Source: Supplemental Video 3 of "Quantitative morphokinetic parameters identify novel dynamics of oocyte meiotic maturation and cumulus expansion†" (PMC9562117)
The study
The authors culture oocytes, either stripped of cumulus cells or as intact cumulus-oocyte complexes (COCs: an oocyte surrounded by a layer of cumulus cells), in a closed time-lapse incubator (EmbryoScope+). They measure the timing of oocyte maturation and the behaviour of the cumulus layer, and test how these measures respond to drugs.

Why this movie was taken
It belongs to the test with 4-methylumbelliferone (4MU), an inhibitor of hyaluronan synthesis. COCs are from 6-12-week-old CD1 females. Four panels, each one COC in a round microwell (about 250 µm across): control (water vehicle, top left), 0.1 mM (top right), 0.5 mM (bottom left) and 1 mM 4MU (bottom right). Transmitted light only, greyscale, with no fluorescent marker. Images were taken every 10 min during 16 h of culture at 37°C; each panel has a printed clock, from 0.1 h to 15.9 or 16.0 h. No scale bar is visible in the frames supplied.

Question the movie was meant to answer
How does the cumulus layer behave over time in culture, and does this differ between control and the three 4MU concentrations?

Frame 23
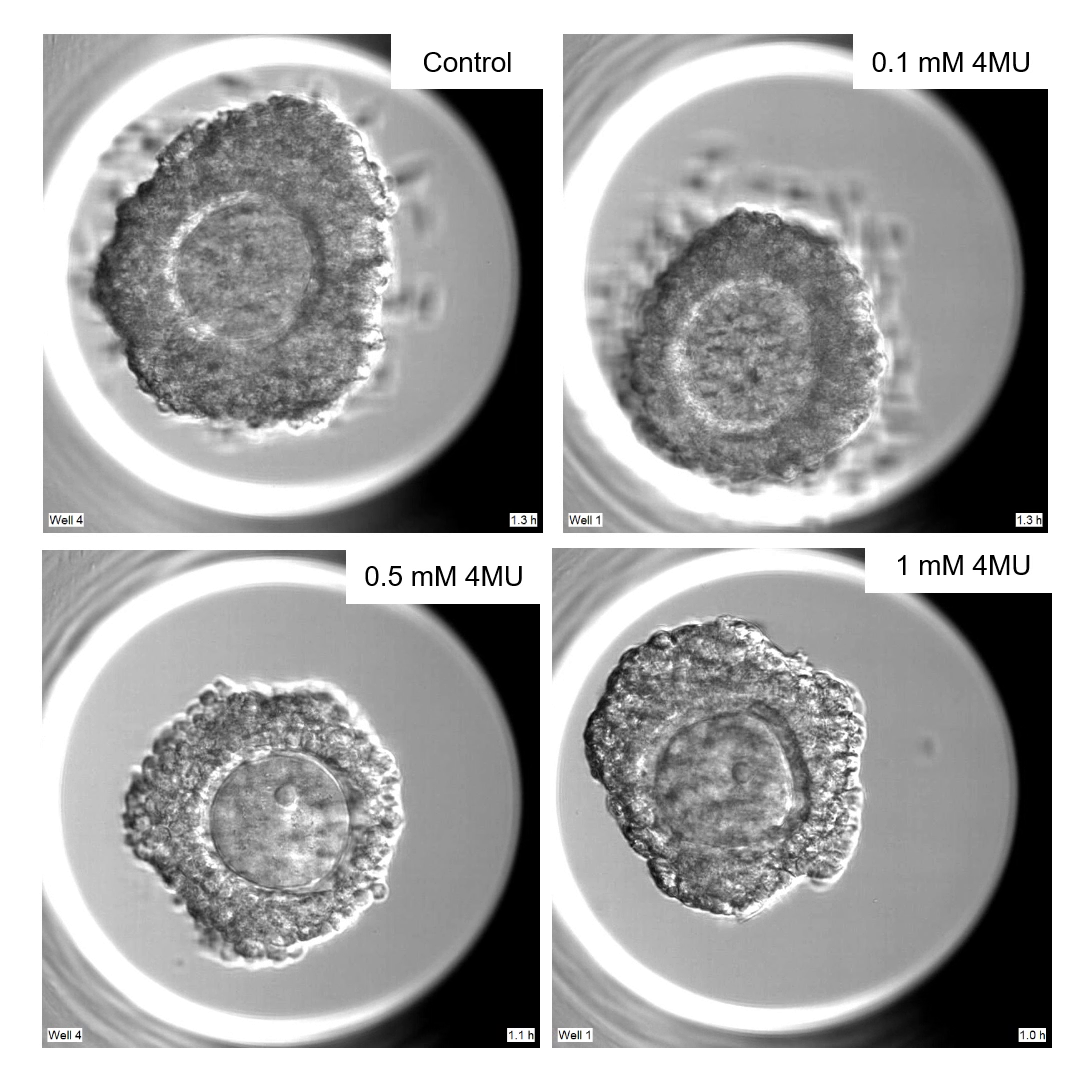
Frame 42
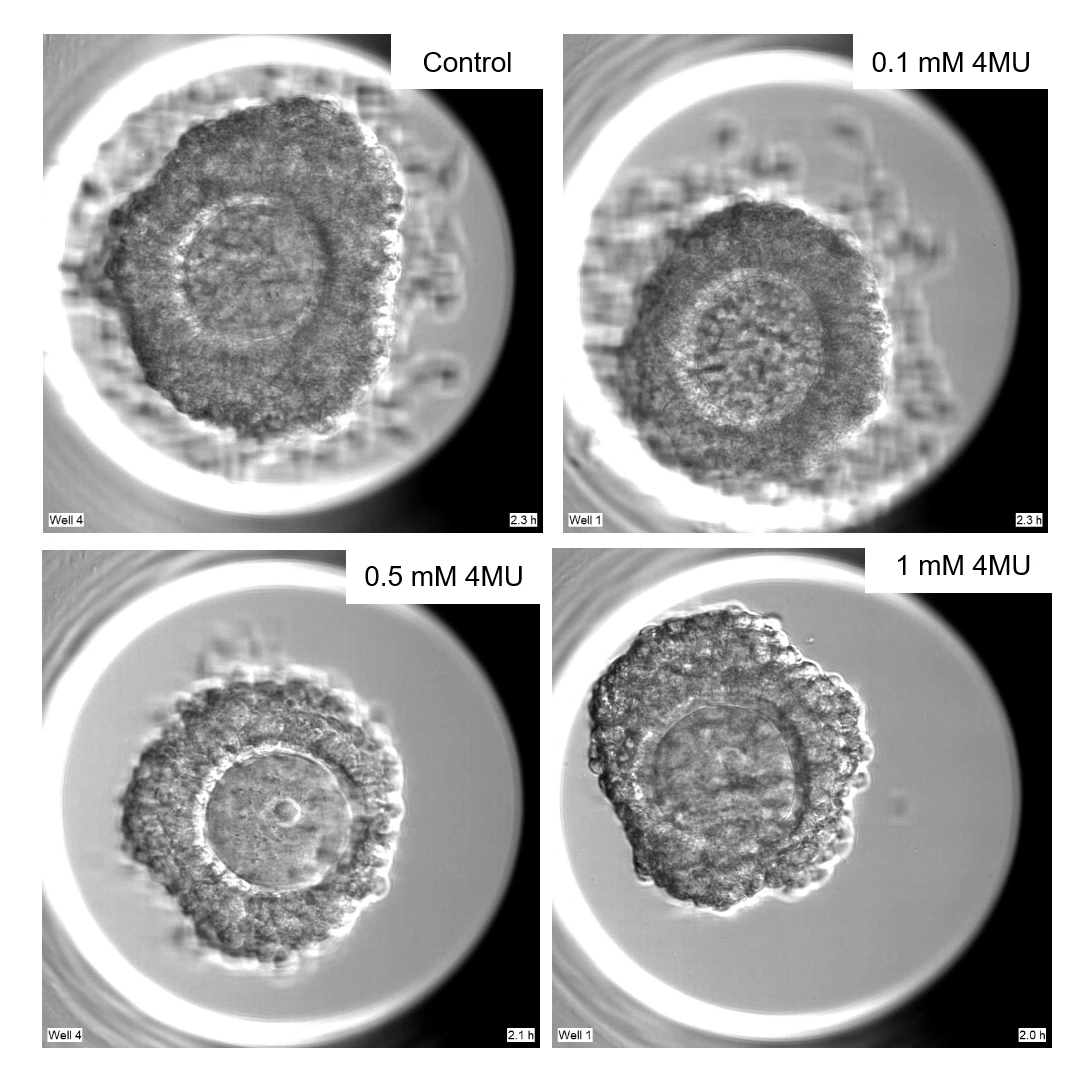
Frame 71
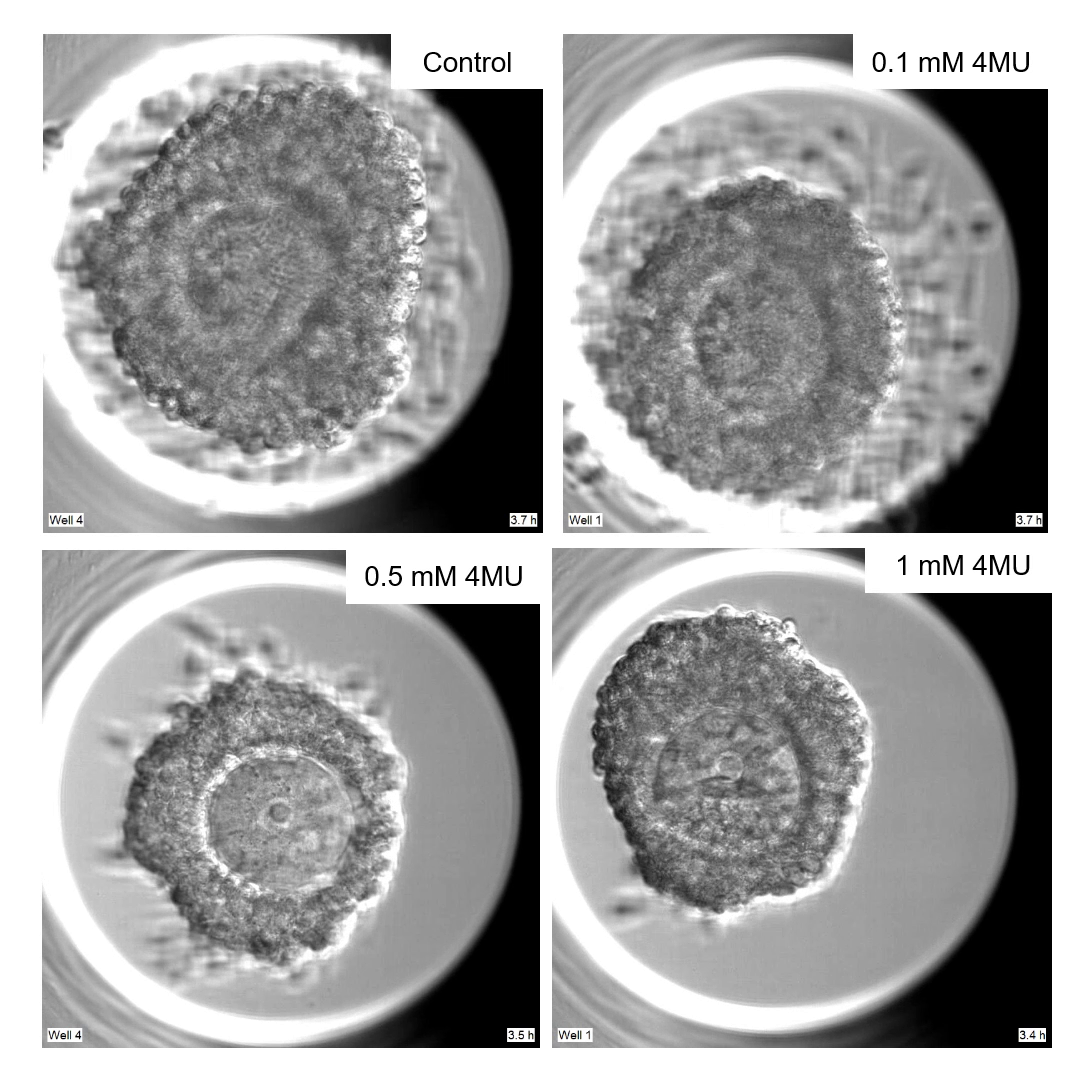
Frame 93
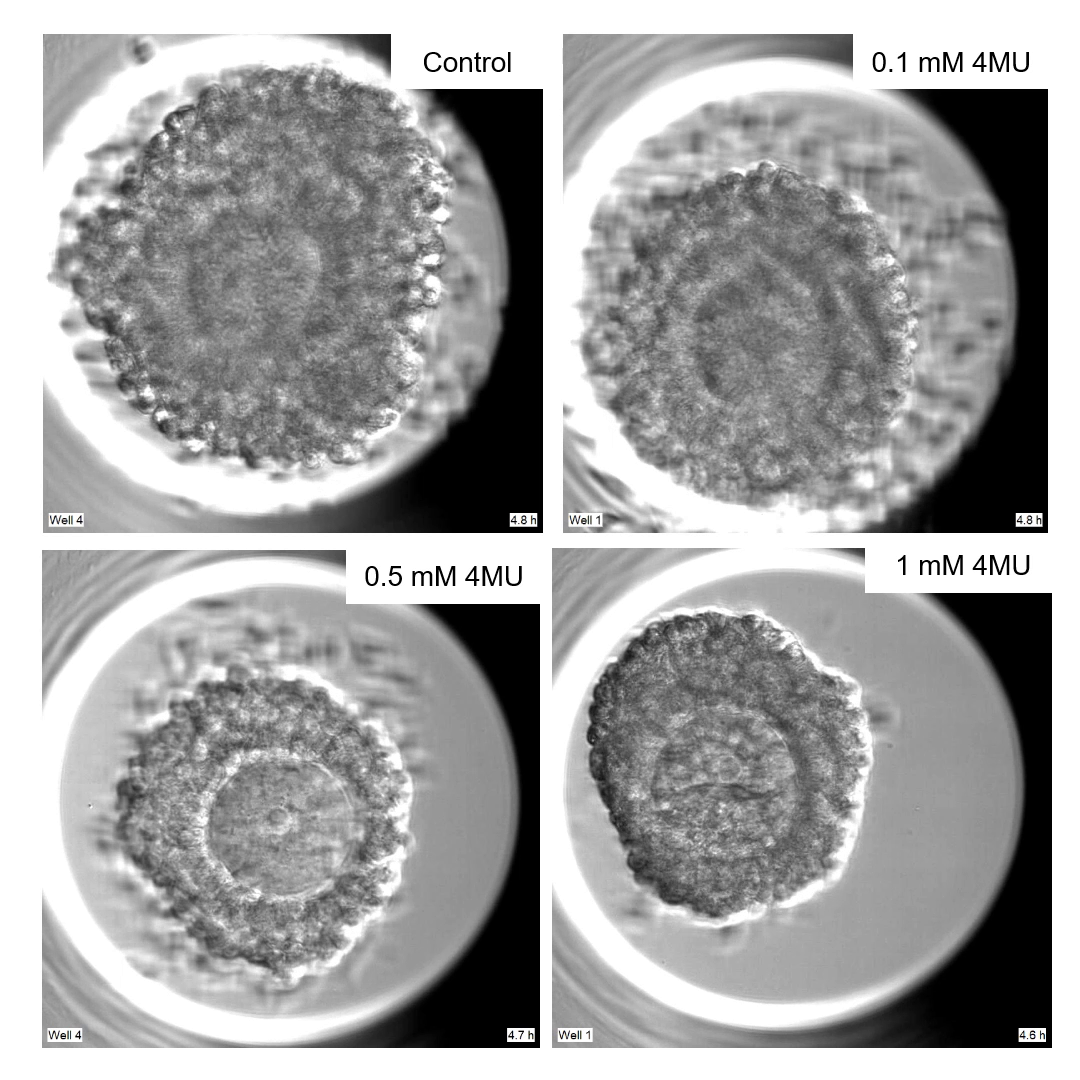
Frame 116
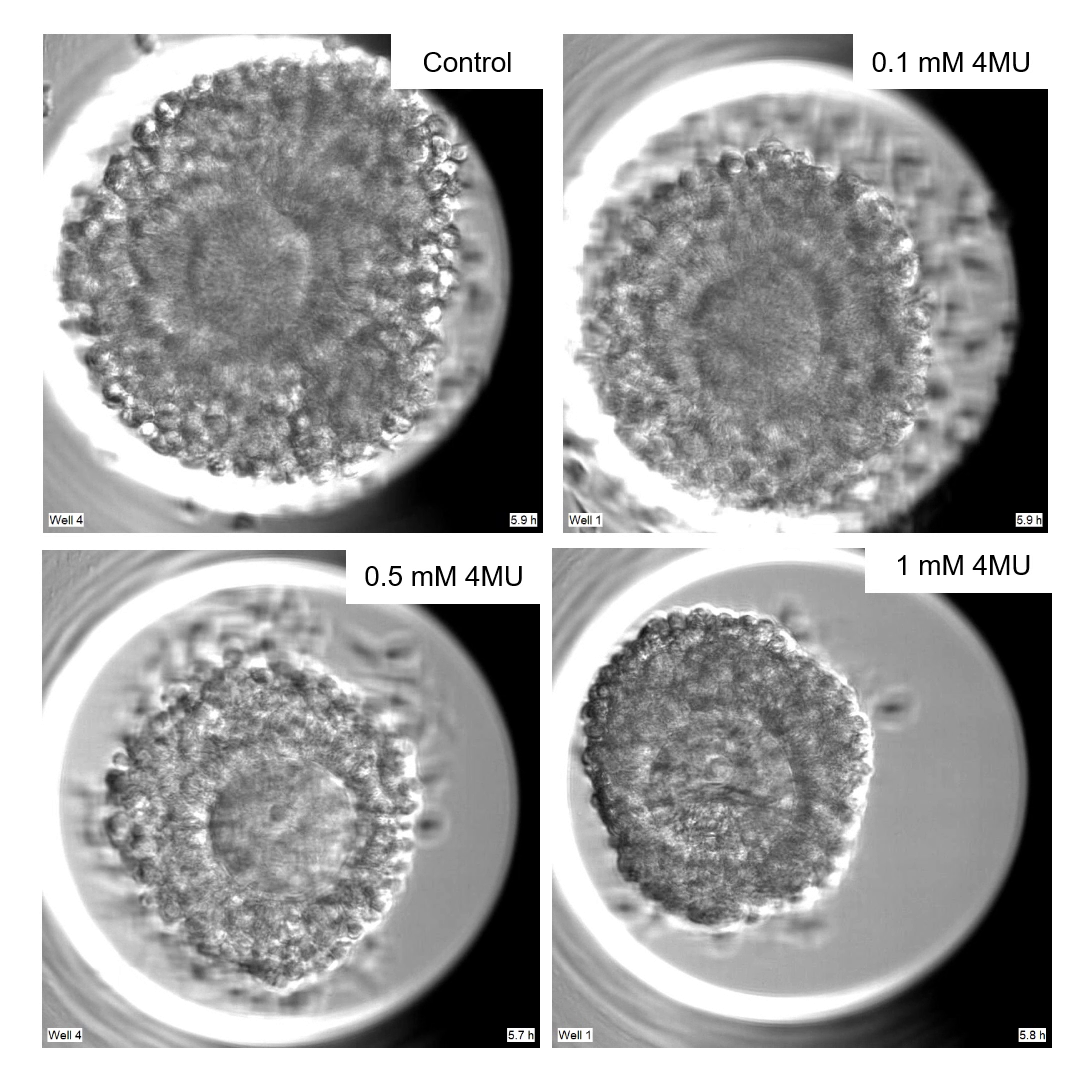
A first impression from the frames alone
Cumulus cells leave the complex hours before the matrix expands, so migration and expansion are separable. Seen: blurred bodies surround the control and 0.1 mM masses by about 1 h and form a fringe by about 2.3 h, while the masses remain tightly packed. At 1 mM, cells leave from about 2.2-2.4 h and become frequent from about 6.5 h, while the mass has hardly widened. Established: cumulus expansion is normally explained by hyaluronan gel swelling. Inference: a separate motile behaviour, perhaps adhesion to the well floor, starts first and does not need an expanded gel. The later start at 0.5 and 1 mM may be ordinary variation, because the notes report untreated complexes starting anywhere from about 1 h to later than 4 h.

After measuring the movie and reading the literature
Cells appear around egg complexes before they swell
In all five cultured mouse egg complexes measured, separate cells appeared around the mass one to four hours before it visibly swelled, and in the two where shapes were followed closely some cells looked as if they were crawling; a drug that limits hyaluronan delayed both steps, so independence is not shown.

What the movies cannot test comes first. There is no adhesion, motility or matrix assay, only one focal plane was exported, each dose is one complex, and I did not measure whether the cells move outward.

Cumulus expansion is usually described as one event: the cells make hyaluronan and the gel pushes them apart. In 5 of 5 complexes here, something happens first. The floor is clean at the start. By about 1 h, blurred bodies surround the control, the 0.1 mM complex and the untreated complex of Video 1; by 2 h they cover 82% and 63% of the open floor in the first two, while the in-focus mass has not grown. The mass passes 1.1x its starting area at 3.1, 3.1 and 2.5 h. At 0.5 and 1 mM both steps come later, in the same order. Denuded oocytes give a flat line at 2-3%, so plastic and focus drift do not make the fringe.

Are these cells crawling? In the two complexes I followed by eye, 1 mM and Video 1, bodies elongate, fork or take T shapes and change between images. Tracked bodies make median net progress of about 0.1 µm/min, against 0.02 in the denuded panel, though the fastest denuded tracks overlap. Crawling is the best reading, not a shown mechanism.

The stronger claim, that migration is separable from expansion, is half supported. In time the fringe leads by 1.4-2.2 h in untreated or 0.1 mM complexes, 2.6-3.4 h at 0.5 mM, and 1.0-4.4 h at 1 mM, where onset depends on threshold. With the drug the two shift together, which speaks against separability. That trend is itself weak: 0.5 mM reaches similar floor cover to untreated Video 1. Hyaluronan inhibition is partial, small area rises occur at 1-1.6 h in three complexes, and the paper's mean layer velocity is high in hour 1, so early matrix is not excluded.

The text I read does not describe the fringe. Figure 3A shows it at 1-4 h, unlabelled, with a bar that ignores it, and Figure 4C shows it too. Supplementary Figures 1, 3, 4, 5 and the table remain unopened.

The idea is known: PMC5805282 describes cumulus migration making space for matrix, with FAK needed for migration but not hyaluronan. What is left as new is the timing in five live complexes, and a caution when scoring expansion.

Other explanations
1) Passive settling or shedding of loose cells: for, a loose clump on the control at frame 1, stationary debris at 1 mM, and no measured outward direction; against, forked and T-shaped bodies that change shape in 2 of 2 COCs inspected, and gradual appearance at the border; likelihood 0.12 as main cause. 2) Early hyaluronan or loosening at the underside pushes cells out while the equator is still compact: for, single focal plane, parallel delay of fringe and swelling, small transient area rises at 1-1.6 h, and paper-mean layer velocity of about 0.08 µm/min in hour 1; against, discrete polarised cells and not an advancing sheet; likelihood 0.15 as main cause, and it may coexist with crawling. 3) Focus change or segmentation lag: against, clean floor at 0.1 h, flat denuded panel, order kept across thresholds, and Figure 3A layer 36, 38, 38, 48 µm at 0.1, 1, 2, 3 h; likelihood 0.03. 4) General slowing by 4MU (most oocytes stay at GV at 1 mM) or ordinary variation as the reason for later onset at 0.5 and 1 mM: cannot be separated with n = 1 per dose.

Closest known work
Nearest opened: PMC5805282, mouse. States that cumulus cells detach and migrate during ovulation to make space for hyaluronan-rich matrix, and that FAK acts on cumulus migration but not hyaluronan production. Same: migration as a step before and separable from matrix. Differs: no live timing of cells leaving a compact COC. Left as new: only that timing, in 5 COCs, in a standard IVM time-lapse. PMC6396505 (opened): cites calpain-dependent cumulus detachment and movement without altered HAS2 expression, yet finds slower KGN scratch migration after HAS2-AS1 knockdown, so evidence on both sides. PMC13419792 (opened, a check, preprint): cumulus cells freed from matrix adhere to and migrate over the well; same behaviour, but late and after matrix loss. PMC10652338 (opened) and PMC10239409 (opened): same time-lapse assay; the passages found score layer velocity only. Akison 2012 and Kawashima 2012 not opened; known only as cited in these papers.

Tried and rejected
First fringe mask included the bright well rim (false baseline 11-21%); replaced with a wider exclusion (baseline 1-3%). Fringe fraction after about 8 h is meaningless because the mass covers the floor. Blob counts were not used for onset (3-8 false peaks at 0.1 h). hp7 mass times were not used (erratic), though they keep the order. Maximum distance from the mass was dropped because it is set by the rim. Nearest-neighbour tracks at 10 min give rough speeds only and were not tested for direction. The earlier claims of measured outward motion and of a 1.4-4.4 h lead at 1 mM were corrected: direction was not measured, and the range is 1.0-4.4 h.

